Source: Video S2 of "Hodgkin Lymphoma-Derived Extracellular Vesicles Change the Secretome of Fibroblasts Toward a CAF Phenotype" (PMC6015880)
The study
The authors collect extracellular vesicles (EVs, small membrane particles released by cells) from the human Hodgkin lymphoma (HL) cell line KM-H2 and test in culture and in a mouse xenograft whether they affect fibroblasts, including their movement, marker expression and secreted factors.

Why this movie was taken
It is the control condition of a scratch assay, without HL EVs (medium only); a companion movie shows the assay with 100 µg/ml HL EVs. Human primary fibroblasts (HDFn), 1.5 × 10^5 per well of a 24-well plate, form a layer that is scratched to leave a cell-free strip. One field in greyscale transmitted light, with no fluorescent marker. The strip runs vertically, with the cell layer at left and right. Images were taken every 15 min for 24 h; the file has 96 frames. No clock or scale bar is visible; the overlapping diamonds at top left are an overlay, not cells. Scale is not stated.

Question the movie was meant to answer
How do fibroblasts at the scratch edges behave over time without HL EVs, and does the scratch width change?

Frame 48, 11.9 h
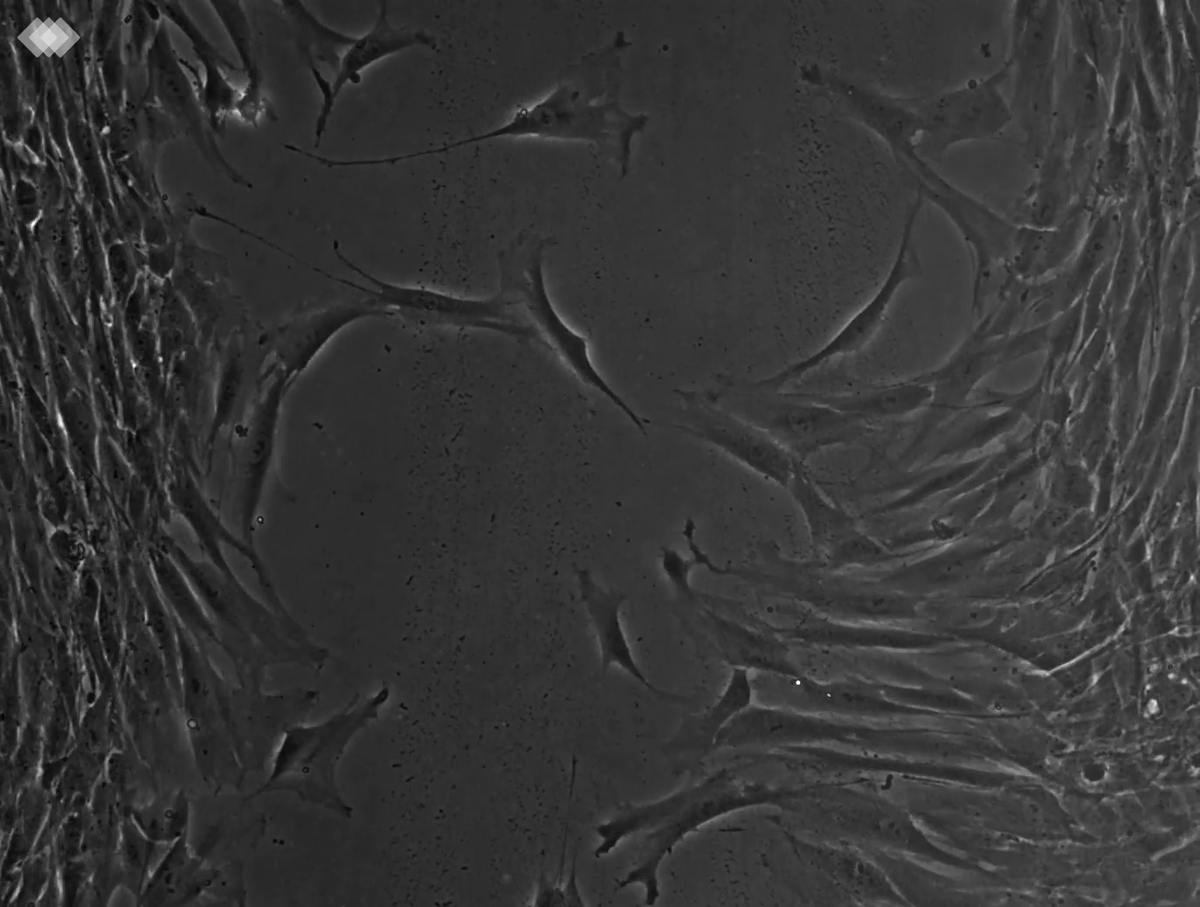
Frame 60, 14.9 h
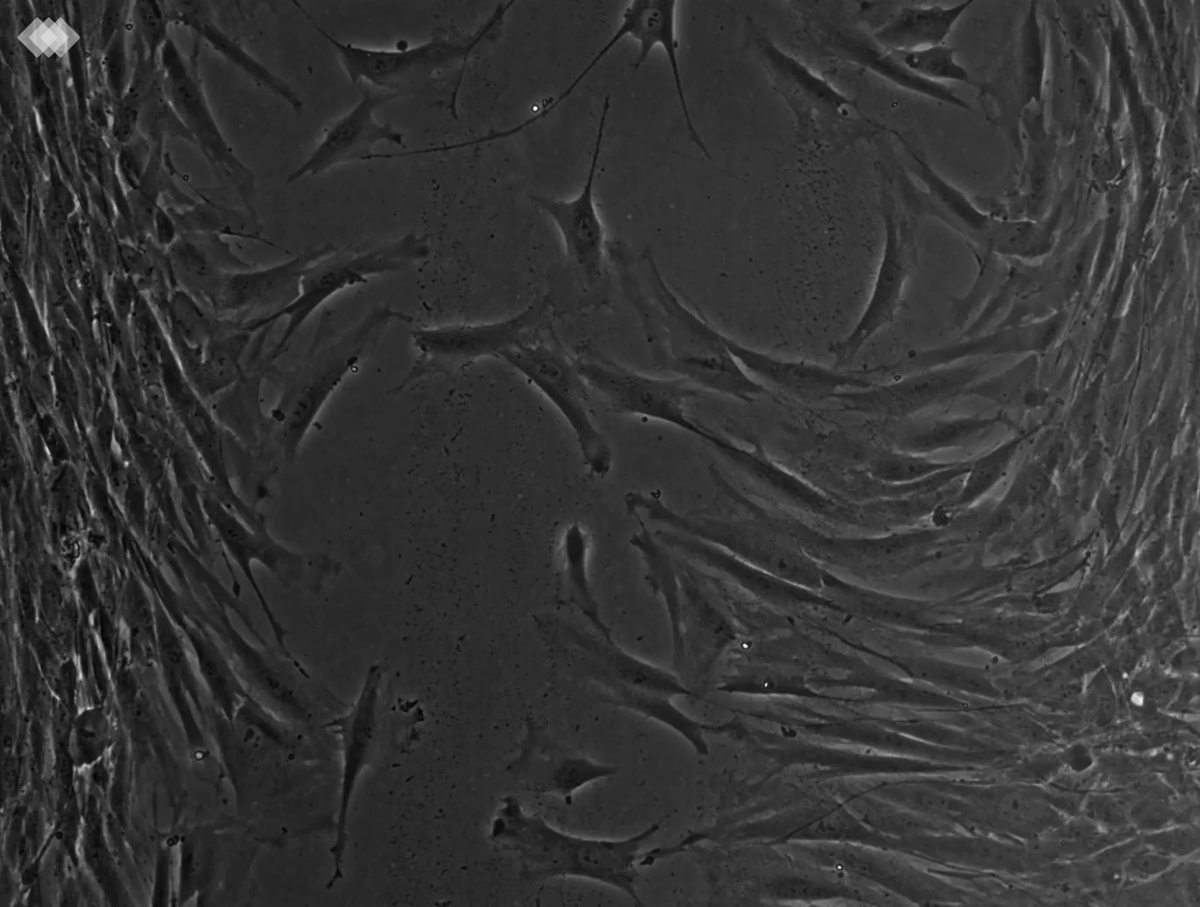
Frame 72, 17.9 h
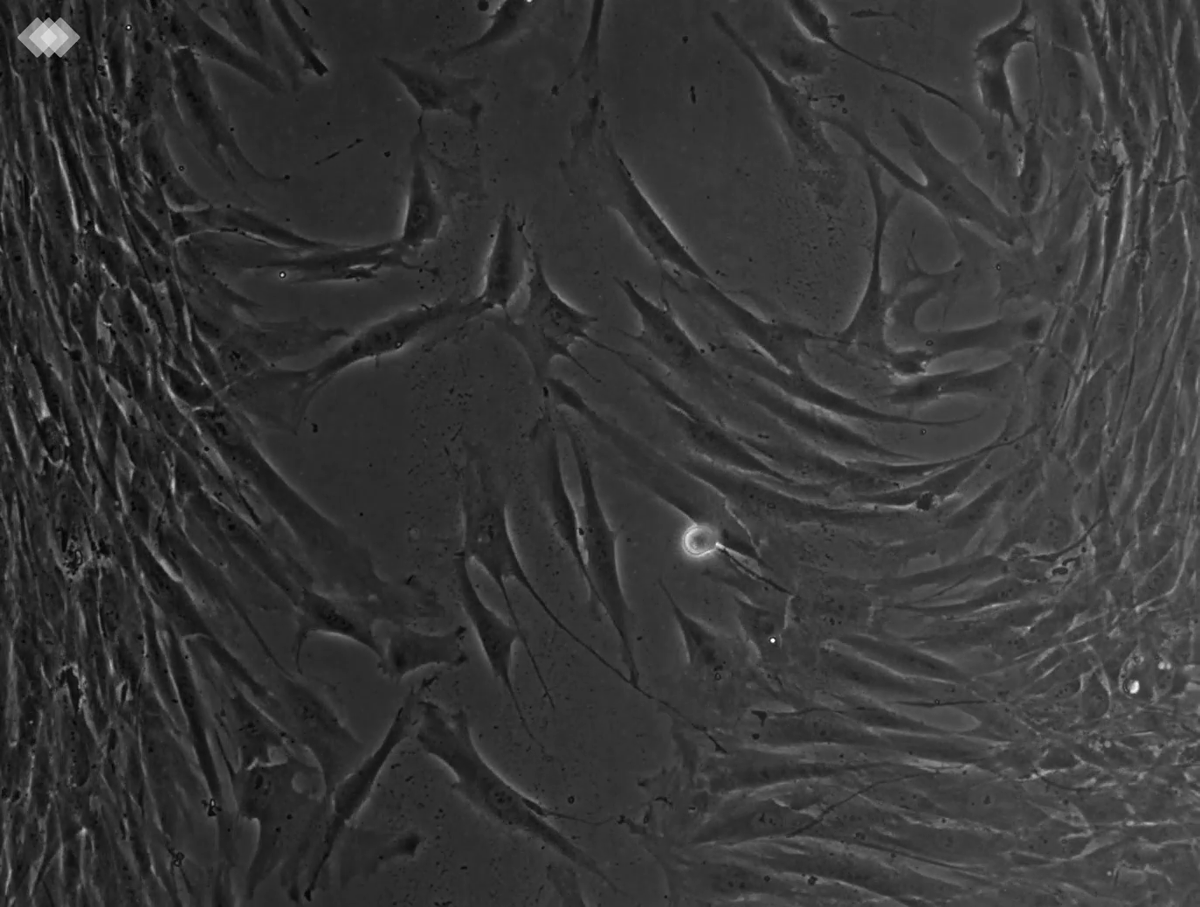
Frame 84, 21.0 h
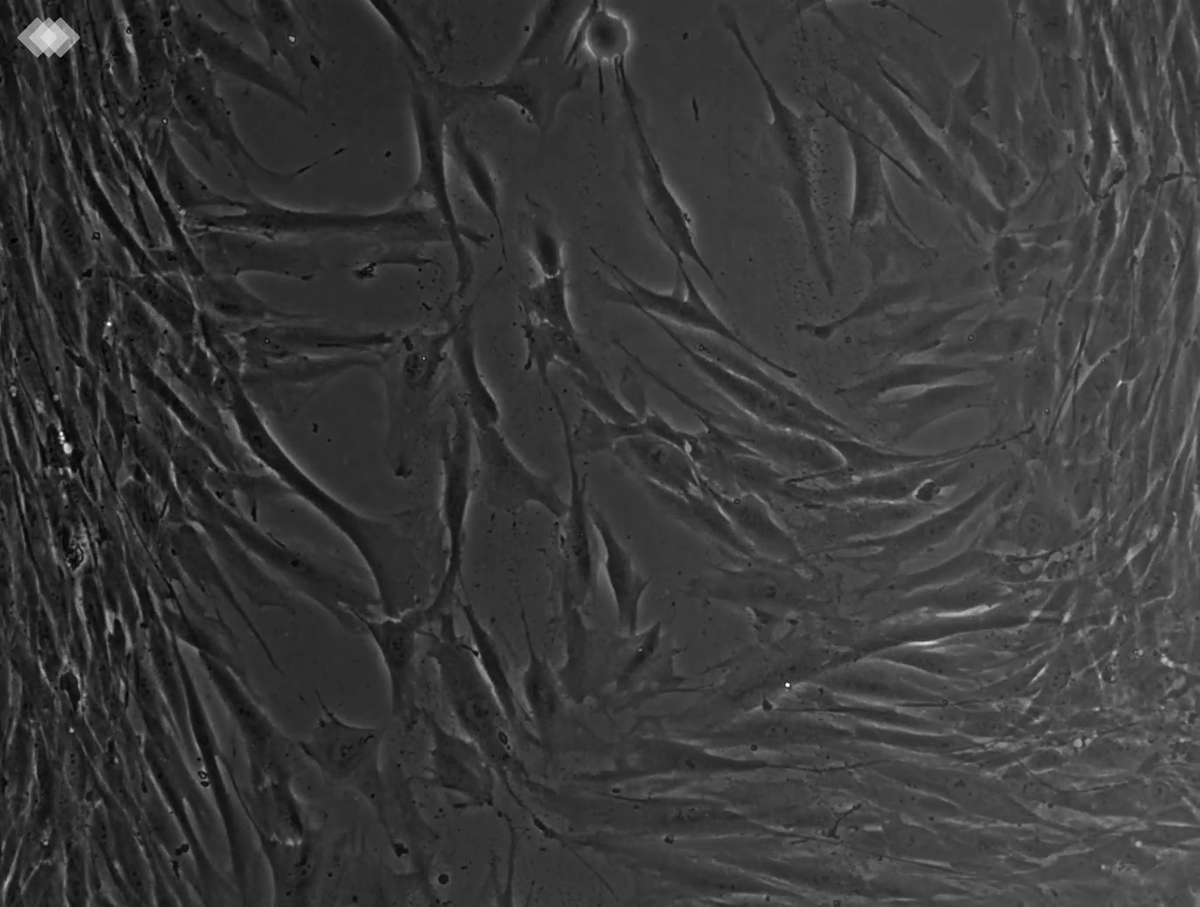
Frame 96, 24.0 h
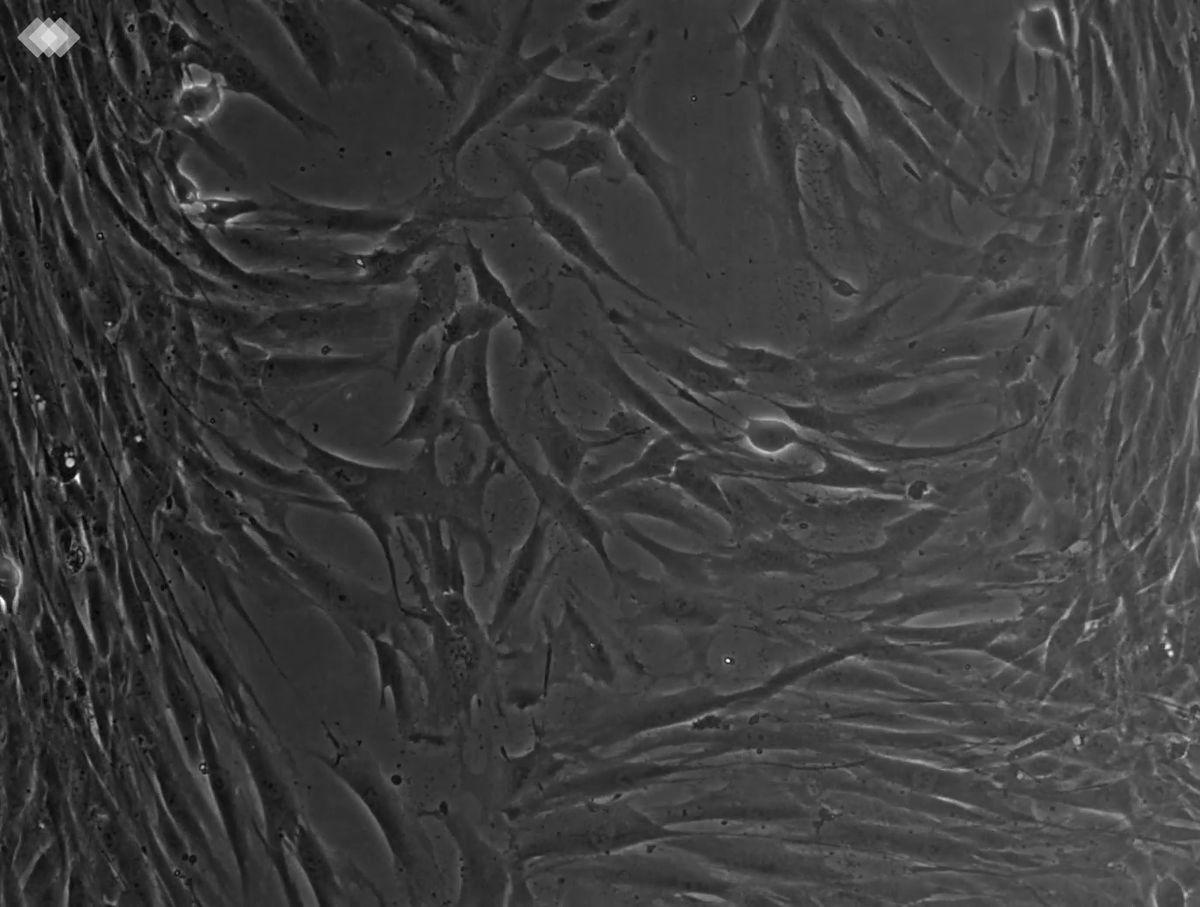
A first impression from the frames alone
A retracting cell leaves a beaded strand on open substrate for about 5 h. Seen: at 15.7-16.4 h a three-pointed cell trails a thin tail toward the left edge. From 16.9 h a broken, beaded line lies on that track and stays almost fixed through about 21.7 h, with a left-edge cell tip at one end. Established: migrating cells can leave retraction fibres, and in some cells migrasomes form on them. Inference: control fibroblasts may deposit their own membrane material in the gap, which matters for a study of added vesicles. A plain adhesion remnant or debris is also possible.

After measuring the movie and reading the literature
Torn-off fibroblast tails stay behind and change
In one untreated culture, one skin fibroblast left a beaded piece of its tail on which dark beads slid and merged for about five hours, and a second severed tail piece changed length before rounding up; what these pieces are made of was not tested.

What the pieces are made of, whether they are sealed or contract, and whether neighbours take them up cannot be tested in this unlabelled movie. What follows is what is seen in three tail remnants in one field, two of them dynamic and one still.

When a fibroblast crawls away, its rear is often the last part to let go. A triangular cell at the left of the wound draws its rear into a thread at 16 h and leaves; a beaded line stays where the thread was. The track was blank before any cell arrived, and the later line stands well above clean control lines beside it. The core sighting is real. The line lasts about 5 h, and three separate bodies remain to the end. While it forms the measured signal is weak at two frames, so continuity there rests on the pictures.

One part of the description fails: the strand is not fixed. Beads slide along it, merge into a rod between frames 77 and 83, then settle as round bodies from about frame 88, while a remnant close by keeps its place. One end body came with the tip of a left-edge cell and joined the strand; the other had been a speck beside its far end. The final bodies are therefore not shown to be shed by the departing cell, although the thread came from its tail.

A second thread is cut at frames 62-64. The piece is about 18 px long, then about 43 px for three frames, then about 18 px again, and five hours later it turns within one interval into a small bright sphere. Shuffled frames are excluded. A living, contractile fragment is the natural inference, but thin ends crossing the threshold may add to the length change, and no static object was measured the same way.

The companion movie with tumour vesicles shows no such strand, but its substrate is dirtier, its gap closes by mid-movie, and the detector missed one visible case in the control. Nothing can be said about an effect of the vesicles.

The source paper measures gap width and end-point staining and does not mention these remnants. The biology is known: puncta move and coalesce on retraction fibres, broken fibres pearl and migrasomes persist for hours, human fibroblasts make migrasomes, and severed cell portions can live on as blebbisomes. This is a new example of that family. The length cycling and the joining of a neighbour's tip body are one event each.

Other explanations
1. Inert debris or scratch mark as the whole thread: about 5%. The track was blank before the cell came, and the nearby remnant stays still.
2. Adhesion footprint with no enclosed membrane: about 10%. Fits the immobile end state, not 20-40 px bead travel and merging.
3. The line is mainly a filopodium of the left-edge cell after frame 74: about 15% as main source, likely as a contributor. The tip reaches the strand and delivers a dark body, but at frames 66-68 the line ran to the departing cell.
4. Particles caught on the thread: likely for one or both end bodies, since many specks settle during the movie; does not explain the thread.
5. Drift or shuffled frames: excluded for the motion. Compression may add to bead contrast. For the second fragment, focus or threshold change could add to the length cycling; its thickening and thinning are visible by eye, but no length control was measured on a static remnant.

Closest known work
NEAREST for the strand: PMC9950420 (opened). Puncta move along retraction fibres and coalesce into swellings that become migrasomes. Same: bead motion and merging on a thin fibre. Differs: labelled cells at super-resolution; here an unlabelled, severed strand that also touches another cell's tip.
NEAREST for the second fragment: PMC11906356 (opened). Blebbisomes form when part of a cell stays attached in one retraction event and the connecting tube is severed; seen in normal colon and mouse embryonic fibroblasts, motile and contractile. Differs: about 10 µm with continuous blebbing; no blebbing seen here.
PMC7617726 (opened): review; fibres break and pearl into beads on a string; migrasomes persist for hours; its retractosomes are 50-250 nm, far below these bodies.
PMC11895310 (opened): human fibroblasts make migrasomes and retraction fibres; no detached strand dynamics in the passages read.
PMC11081009 (abstract only): disputes classing migrasomes as EVs.
Recalled lead, not found by search: older work on autonomously moving cytoplasmic fragments of human fibroblasts.
LEFT AS NEW: only reversible length change of one thin fragment, and joining of a neighbour's tip body to one strand.

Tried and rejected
Global registration on a fixed patch gave spurious large shifts once cells entered it, and whole-field registration failed at frames 92, 94 and 95; a stationary remnant was used as reference. Two of four parallel control lines (SD 2.2 and 3.1) crossed specks or cells and were not used. The first automatic search returned mostly settling specks. Candidates at (300,268), (908,233), (261,640), (550,640) and six sites in Video S1 gave no clear new case. The first segmentation of the second fragment merged nearby specks; redone in a check. A deposit rate with and without HL EVs was dropped: one field each and a detector that missed a visible case.

